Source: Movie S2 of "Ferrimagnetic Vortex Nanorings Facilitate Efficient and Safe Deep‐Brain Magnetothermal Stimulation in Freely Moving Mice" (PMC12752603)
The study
The authors attach magnetic nanoparticles to cells carrying the heat-sensitive ion channel TRPV1 and apply an alternating magnetic field (AMF), which makes the particles heat up locally. They test the method in cultured cells and in mice, comparing ring-shaped particles (FVIOs) with conventional superparamagnetic ones (SPIOs).

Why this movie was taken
It is part of the test in cultured primary cortical neurons (species not stated), transduced with a lentivirus encoding His-tagged TRPV1 and mCherry. Anti-His antibody-coated FVIOs, at an Fe concentration of 324 µg/mL, target the tagged channel. Green is the calcium indicator Fluo-4, brighter when intracellular calcium rises; mCherry is not shown. Single panel, confocal microscope, 20× magnification. The printed label reads AMF OFF or AMF ON (stated field 20 mT, 290 kHz). No clock or scale bar is visible in the frames supplied; frame interval is not stated.

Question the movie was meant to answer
Does Fluo-4 fluorescence in these neurons differ between field off and field on, and if so, in which cells and when?

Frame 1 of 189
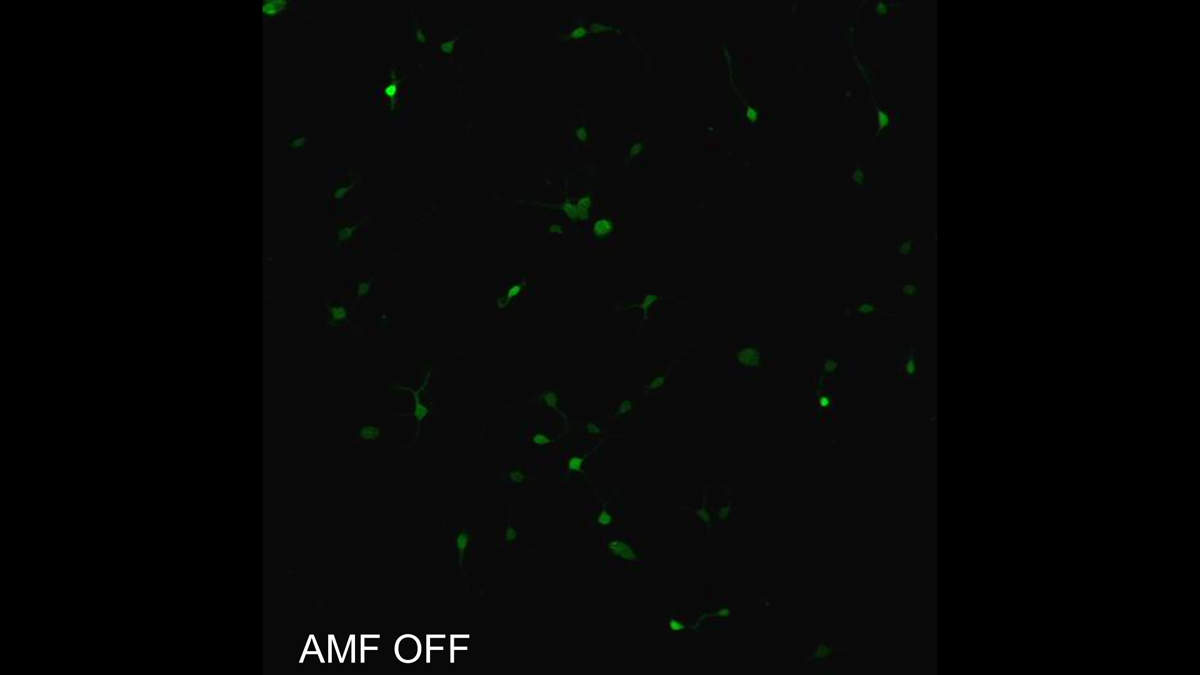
These cultured cortical neurons are at rest with the field off, holding cytosolic calcium low, as neurons generally do (around 100 nM) by pumping it out of the cell and into the ER against a steep inward gradient. Most of the sparse cells show dim to moderate Fluo-4 in a small soma, and some extend thin neurites, including one cell with a forked, dendrite-like process. A few larger oval cells without visible processes may be glia, and the small, rounded, very bright ones may be stressed or calcium-loaded. Fluo-4 is not ratiometric, so these differences could equally reflect dye loading, cell thickness or focus; each cell is best compared with itself over time.

The lentivirus should have given many of these cells TRPV1, a cation channel that in other work opens above roughly 42 °C. The antibody should hold nanorings against its His tag, so the field would heat the membrane around the channel. Calcium would then enter through TRPV1, and the depolarisation could recruit voltage-gated calcium channels and spiking, which might spread across any synapses. With mCherry not shown, we cannot tell which cells express the channel, and one frame cannot reveal spontaneous activity, so the coming field-off frames must set the baseline.

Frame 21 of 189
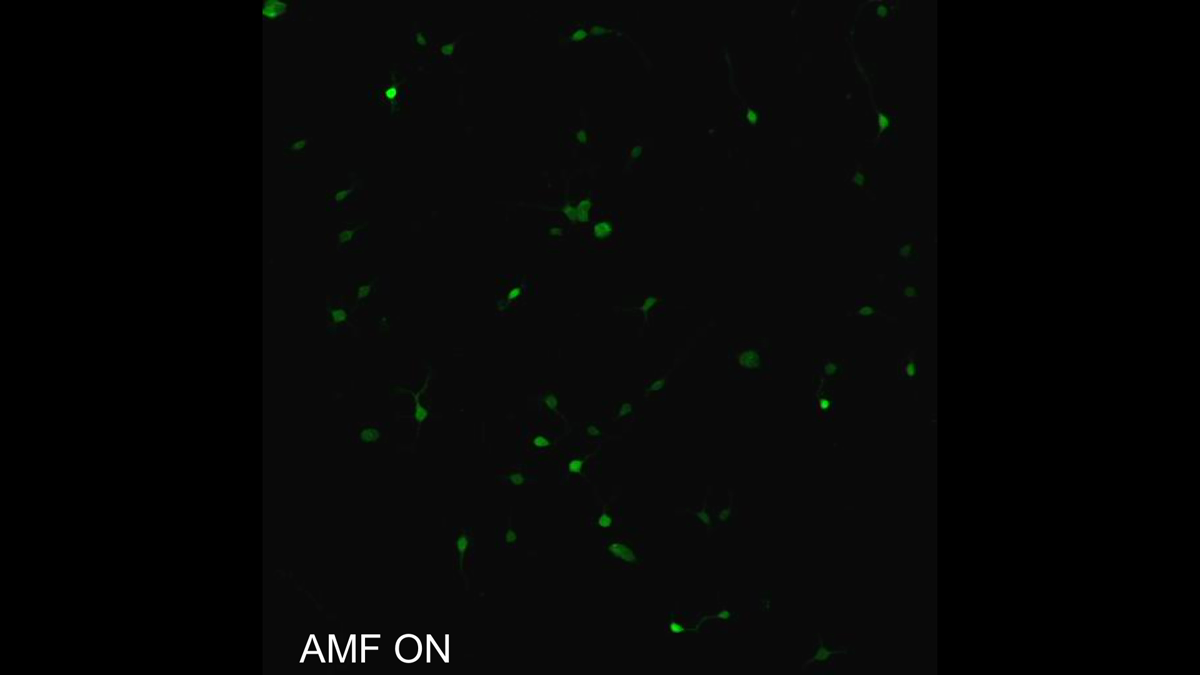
One neuron begins to gain calcium almost as soon as the field comes on, while most of the culture stays quiet. The label turns to ON at frame 10. In the tight central cluster, the lower of the three somata is level through the off frames, then brightens frame by frame to about 1.5 times its field-off Fluo-4 by frame 21, while its two touching neighbours and the bright round cell beside them stay put. That selectivity makes a general effect of the field on the dye unlikely. A small soma in the lower-central group also rises by about 40% from around frame 14.

Calcium entry through TRPV1 under warming nanorings would fit the timing, and unequal expression or particle binding could explain why so few cells respond. Nine field-off frames are too few to exclude spontaneous activity, and with the frame interval unknown the delay cannot be put in seconds.

Thin neurites sharpen as the label changes and fade again by frame 21, including the hooked process of the bright bipolar cell, while somata change the opposite way. That is a focus change, not calcium. In other magnetothermal work the field heats the objective and shifts focus (PMC5779110), so focus here may not be independent of the field.

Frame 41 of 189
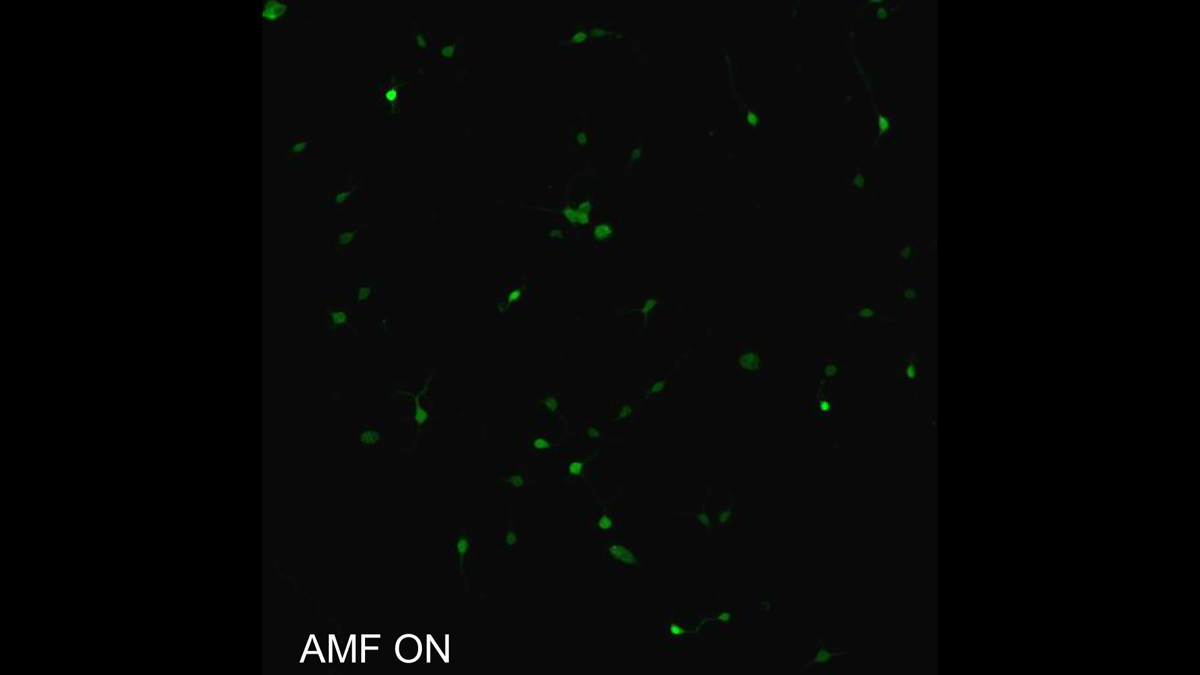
Two neurons in the central cluster carry a calcium rise in this interval, and a third cell elsewhere starts one. The lower soma of the cluster, already climbing, reaches about 2.4 times its field-off Fluo-4 near frame 37. The left soma touching it follows later, gaining about a third between frames 28 and 38. Both begin to fall by frame 41. The upper soma of the cluster and the bright round cell beside it hold steady, so neither focus nor a field effect on the dye explains the change.

The order, lower cell first and left cell second, could mean that activity passed between touching neurons, or that each warmed to its own TRPV1 threshold at a different time; the movie cannot separate these. In the lower-right pair, one soma leaves its baseline at about frame 35 and stands near 1.6 times it by frame 41. A few dim neurons near the field's edges gain 30-50%, a size that focus could partly produce. The rest of the culture stays near its earlier levels.

The hooked process of the bright bipolar cell and the curved neurite in the lower group sharpen and fade in step, and somata move the opposite way. Repeated small focus corrections explain this, so neurite brightness alone is a poor calcium readout here.

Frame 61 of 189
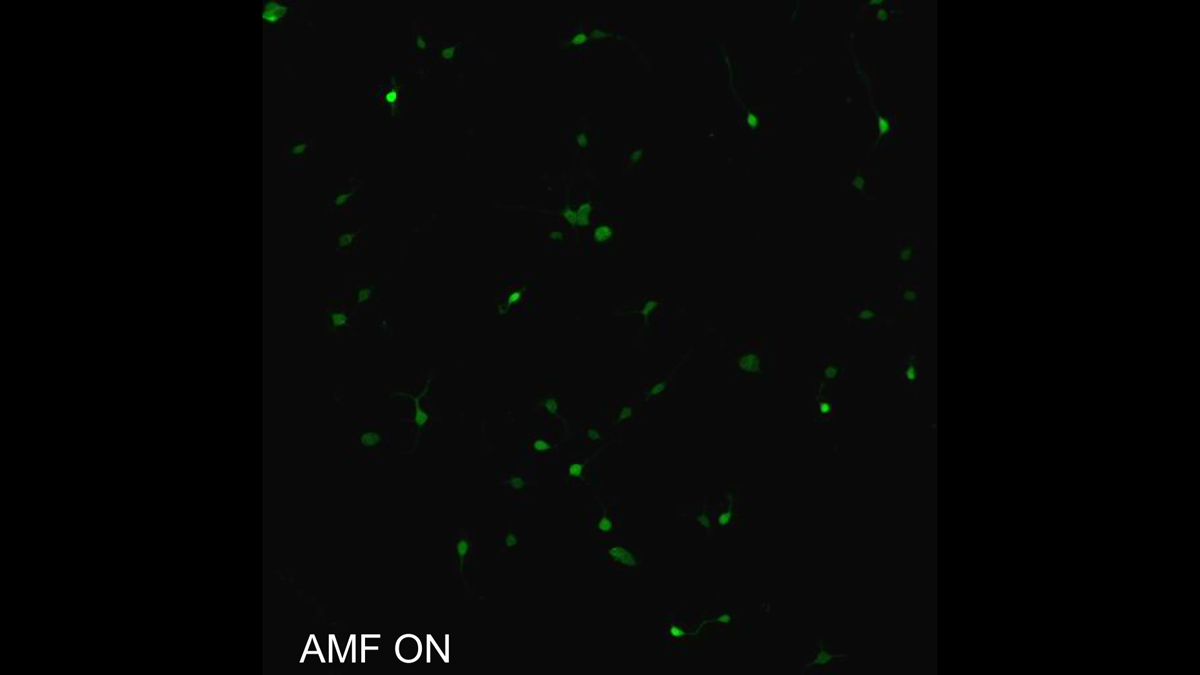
As the central cluster clears its calcium, another neuron takes on much more. In the cluster, the lower soma falls from about twice its field-off Fluo-4 to about 1.5 times by frame 61, and the left soma returns most of the way to baseline, completing a slow transient that rose and decayed over some fifty frames with the field on throughout. TRPV1 desensitising to heat could let pumps and exchangers win (mouse TRPV1 desensitises with a time constant near 17 s, PMC6513986), but so could the end of a spontaneous calcium event.

In the lower-right pair, the responding soma climbs step by step from about 1.7 to 4.5 times its own field-off level. Its short upright process, barely visible before, now fills with signal too. The adjacent partner stays within about 10% of its baseline, so neither a focus shift nor a general effect of the field on the dye can explain the climb.

A gradual climb suggests sustained influx outpacing clearance rather than one brief spike-driven transient. TRPV1 opening under heated nanorings would fit, with the difference between neighbours reflecting unequal channel expression or particle binding, which we cannot check without mCherry. Spontaneous activity or a stressed cell losing calcium control is also possible. No spread from the responder to its partner is visible.

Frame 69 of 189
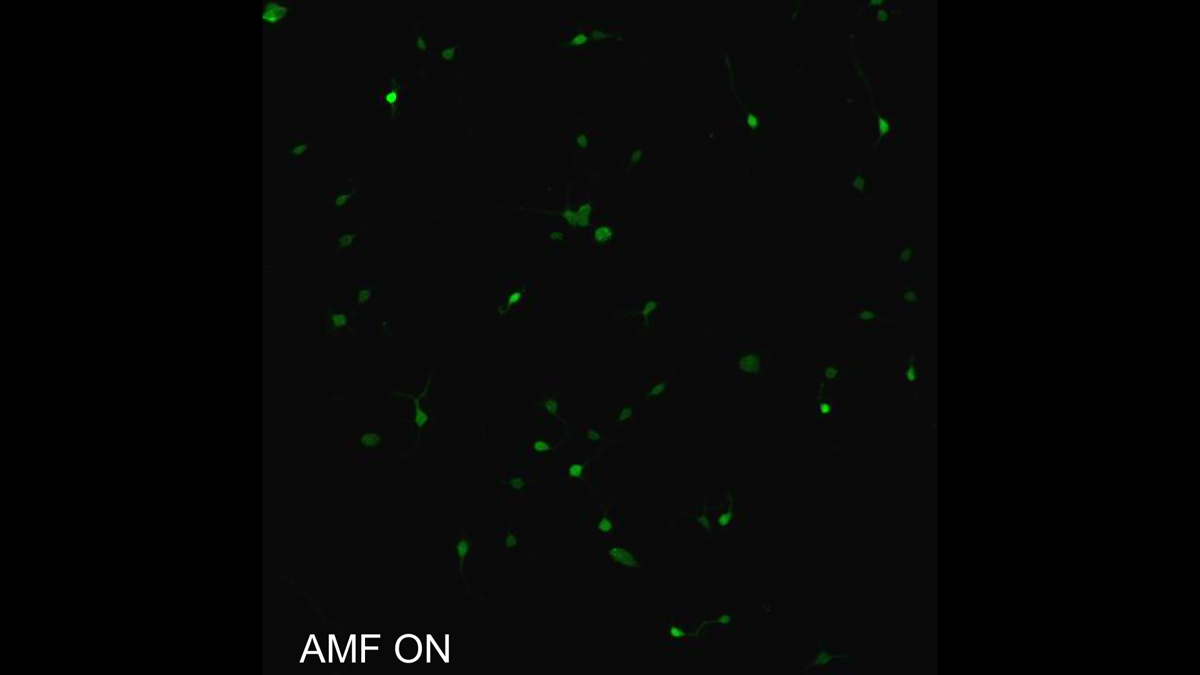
The strongly responding neuron, in the lower-right pair, now holds its calcium at a raised level, about 4.5 times its field-off Fluo-4, rather than climbing further or recovering. Its soma and short upright process stay about as bright as at the end of the previous interval, while the partner beside it remains dim. A held elevation supports the earlier view that this is not a single brief spike-driven transient: calcium entry and clearance by pumps and exchangers have probably come into balance. TRPV1 kept open under warmed nanorings would do this, but so would a stressed cell regulating calcium poorly, and these frames cannot separate the two.

The lower soma of the central cluster continues to settle toward baseline, so two neurons under the same field are handling calcium in opposite ways. No new soma rises beyond frame-to-frame flicker, and the responder has not visibly recruited its neighbour. Even cells joined by visible neurites, such as the pair at the lower edge, keep their levels. That suggests either that synaptic coupling is weak in this sparse culture or that the responder is not driving its targets strongly enough for Fluo-4 to report it.

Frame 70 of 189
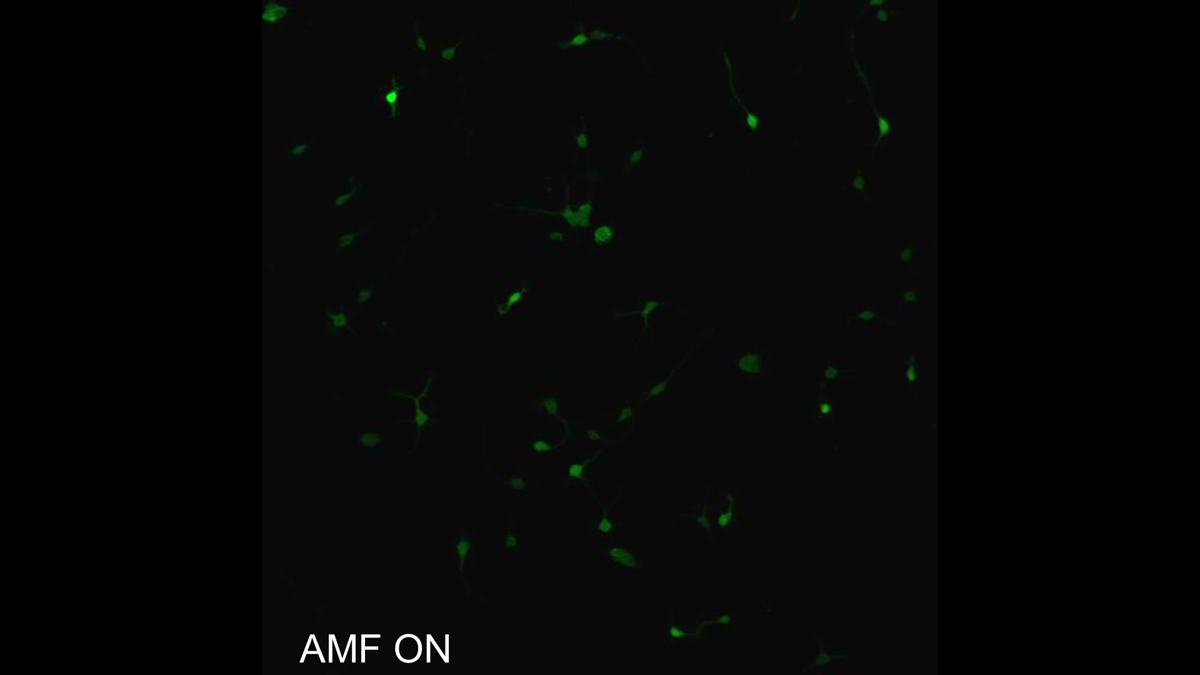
The neurons show no new calcium response over this single frame step. Fine processes become clearer across the culture while many somata, including those in the lower-right pair, dim slightly. Calcium would not be expected to rise in neurites and fall in cell bodies of so many unconnected neurons at once, so the focal plane has probably moved toward the substrate, where neurites adhere beneath the thicker somata.

That plane shows more of the culture's wiring: the curved neurite in the lower group runs more continuously between two somata, and the long processes of the upper-right cells can be followed further. Such contacts could carry synaptic signals, though touching neurites need not be functional synapses.

The responder in the lower-right pair dims by about a fifth, as its partner does, and stays much brighter than that partner, so its calcium still appears raised. Its short upright process brightens with the other neurites. In equally sharp earlier views that process was barely detectable, so focus alone cannot account for its signal, and raised calcium probably extends from the soma into the process.

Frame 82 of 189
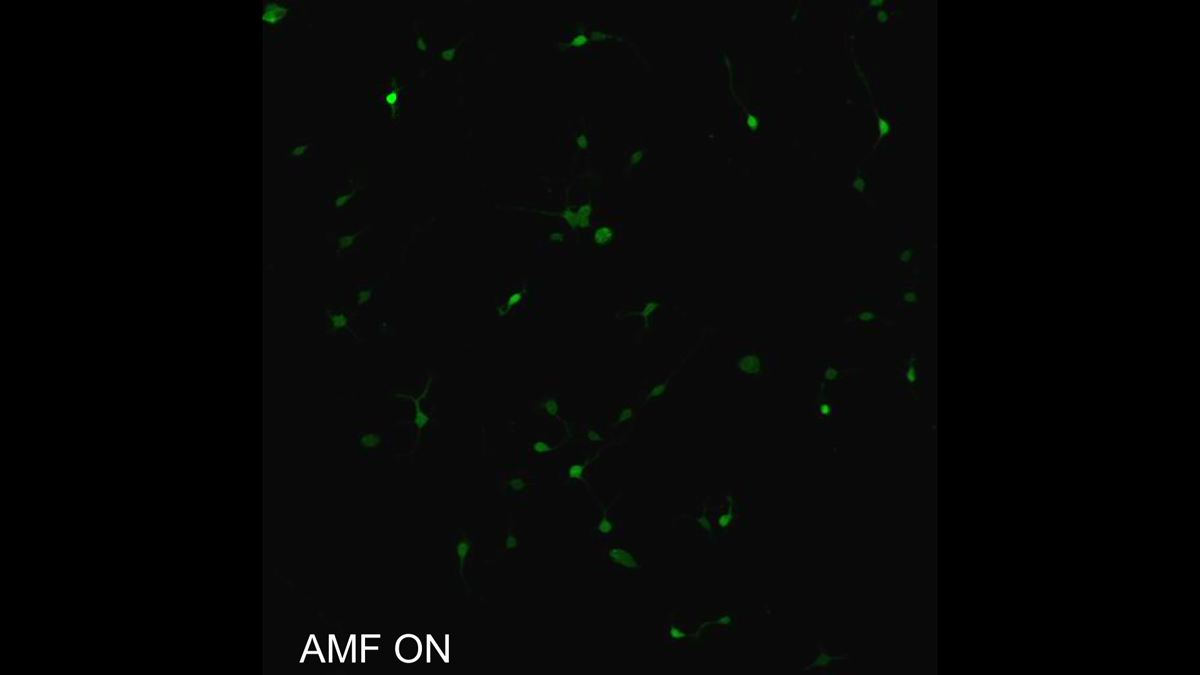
The culture is largely unchanged under the field: one neuron holds its calcium high and most others keep near their earlier levels. The responder in the lower-right pair remains more than four times its field-off Fluo-4 and much brighter than its partner throughout, with no clear further climb and no recovery. In other work mouse TRPV1 desensitises to sustained heat with a time constant near 17 s (PMC6513986), yet this soma shows no decline. Influx may be too modest to shut the channel down, or voltage-gated entry or poor clearance may be helping to hold the level. Fluo-4 cannot separate these.

The brighter of the two neurons at the top edge has crept up to nearly 1.5 times its field-off level, while the dimmer one beside it has not changed. That difference hints at a weak, slow calcium gain in one cell, though it is small enough that cell height and focus could contribute.

The cells strung along the long neurite in the central-lower group show no stepwise rise from one soma to the next, so there is still no sign of recruitment there. The long processes of the upper-right neurons become fainter while their somata stay bright, and somata in the lower groups regain brightness. Both fit the focal plane moving back up from the substrate better than a calcium change.

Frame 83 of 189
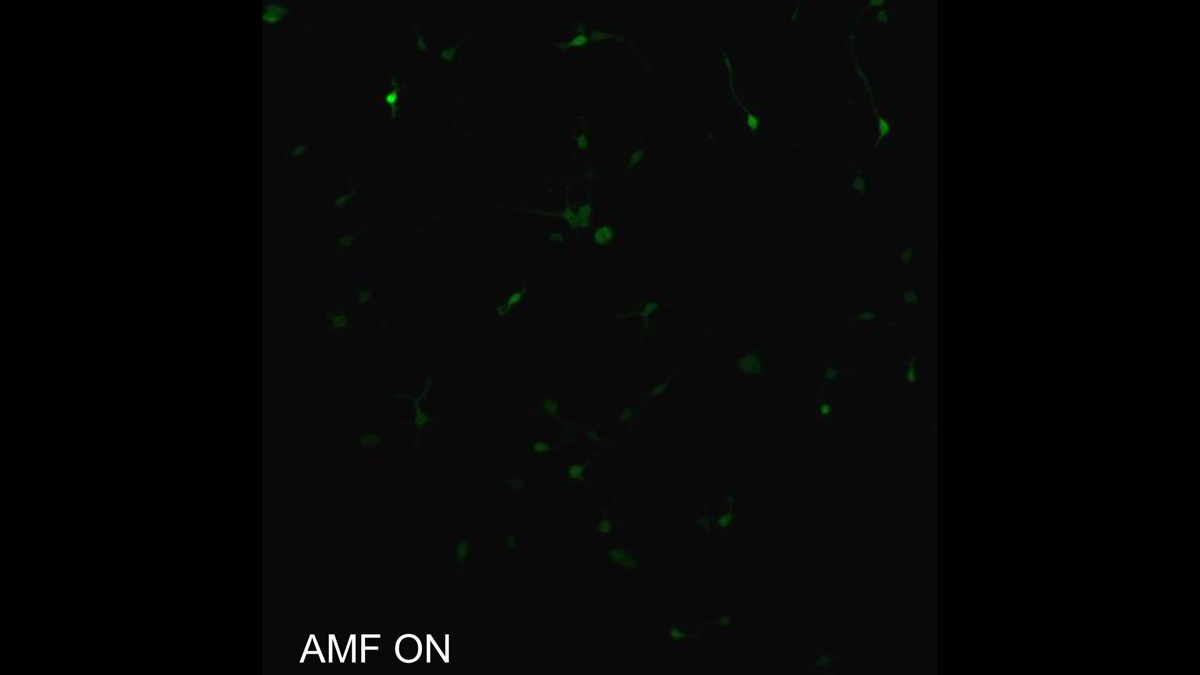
The neurons have probably not changed their calcium over this single step, even though most of the culture dims at once. Somata across the lower half fade and blur together, including unconnected neurons and the large oval, possibly glial cells. Meanwhile the long processes of the upper-right neurons grow clearer and their somata stay bright. Cells already near resting calcium have little left to clear, and no shared signal would be expected to reach such different, separated cells in one step. A shift of the focal plane, probably toward the substrate again and uneven across a slightly tilted dish, explains the pattern better than inhibition or pumping.

The responder in the lower-right pair dims too, but its partner fades with it and it remains clearly the brighter of the two. Its fall is therefore not evidence of calcium recovery or TRPV1 desensitisation. No soma brightens against the trend, so recruitment is still not visible.

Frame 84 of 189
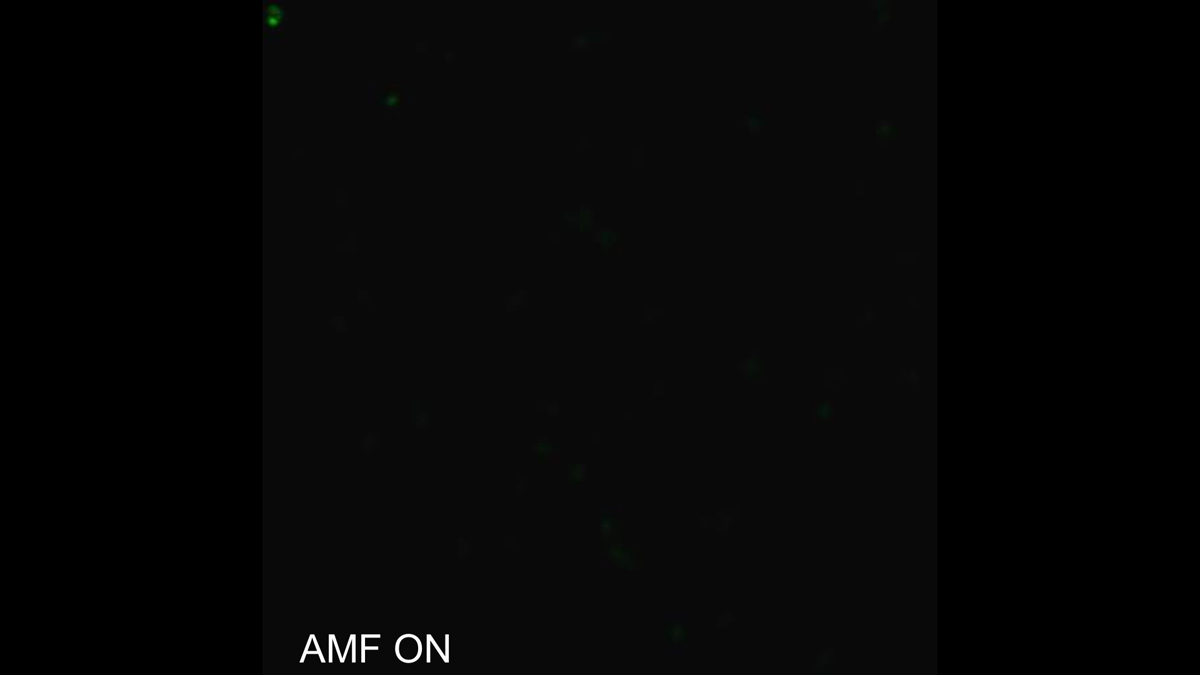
The neurons have almost certainly not emptied their calcium here, although Fluo-4 nearly vanishes from the whole culture in one step with the field still on. Resting neurons have little calcium to lose, and pumps would not act in unison across unconnected cells. Dye leakage or lysis would not strike them all at once either. The large cell in the upper-left corner stays bright and now resolves into two compact spots, which argues against simple loss of illumination. Neurites disappear and faint soma remnants persist, several from the larger oval cells, so the focal plane has probably jumped above most of the layer, catching only taller or rounded cells.

The corner cell's bright spots are probably the tops of rounded cell bodies newly in focus, so they are not evidence of calcium entry. The lower-right pair leaves only a trace too faint to compare the two cells, so the responder's calcium level cannot be judged in this frame. Absence of signal elsewhere says nothing about TRPV1 closing.

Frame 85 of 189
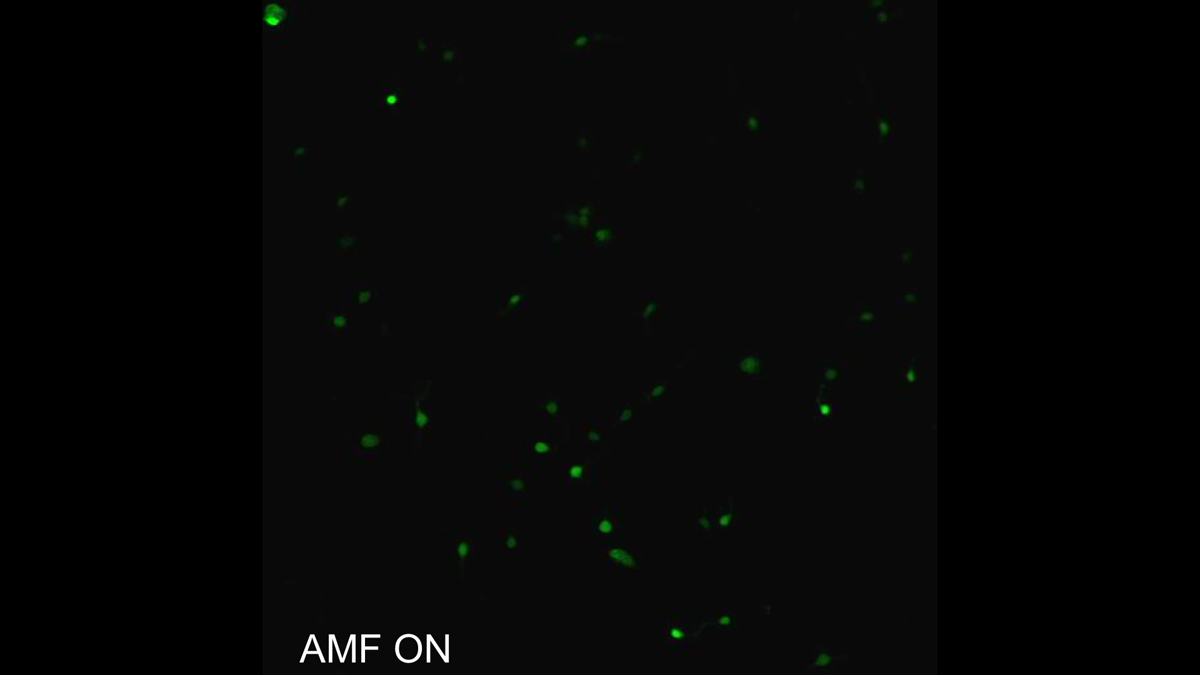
The neurons kept their calcium through the blackout. Within one frame step somata reappear across the whole culture, in the same places and with broadly the same bright-to-dim ranking. Lysed or dye-depleted cells could not recover this way, and unconnected neurons and presumed glia would not refill with calcium together. This supports the earlier reading of a focal jump, now largely reversed. The recovery is uneven: lower-field somata return to full brightness, while many upper ones stay near half, as a tilted dish would give. The plane probably lies high in the somata, since cell bodies and the large oval cells are crisp while most long neurites stay faint.

The responder in the lower-right pair is again clearly brighter than its dim partner, so its raised calcium most likely persisted. No neuron stands out as newly raised. The corner cell is brighter than before, but it also changes to a rounded double profile, as expected when a tall cell comes into focus. The culture-wide brightening is therefore not a response to TRPV1 opening, though a measured intensity trace could easily mistake it for one.

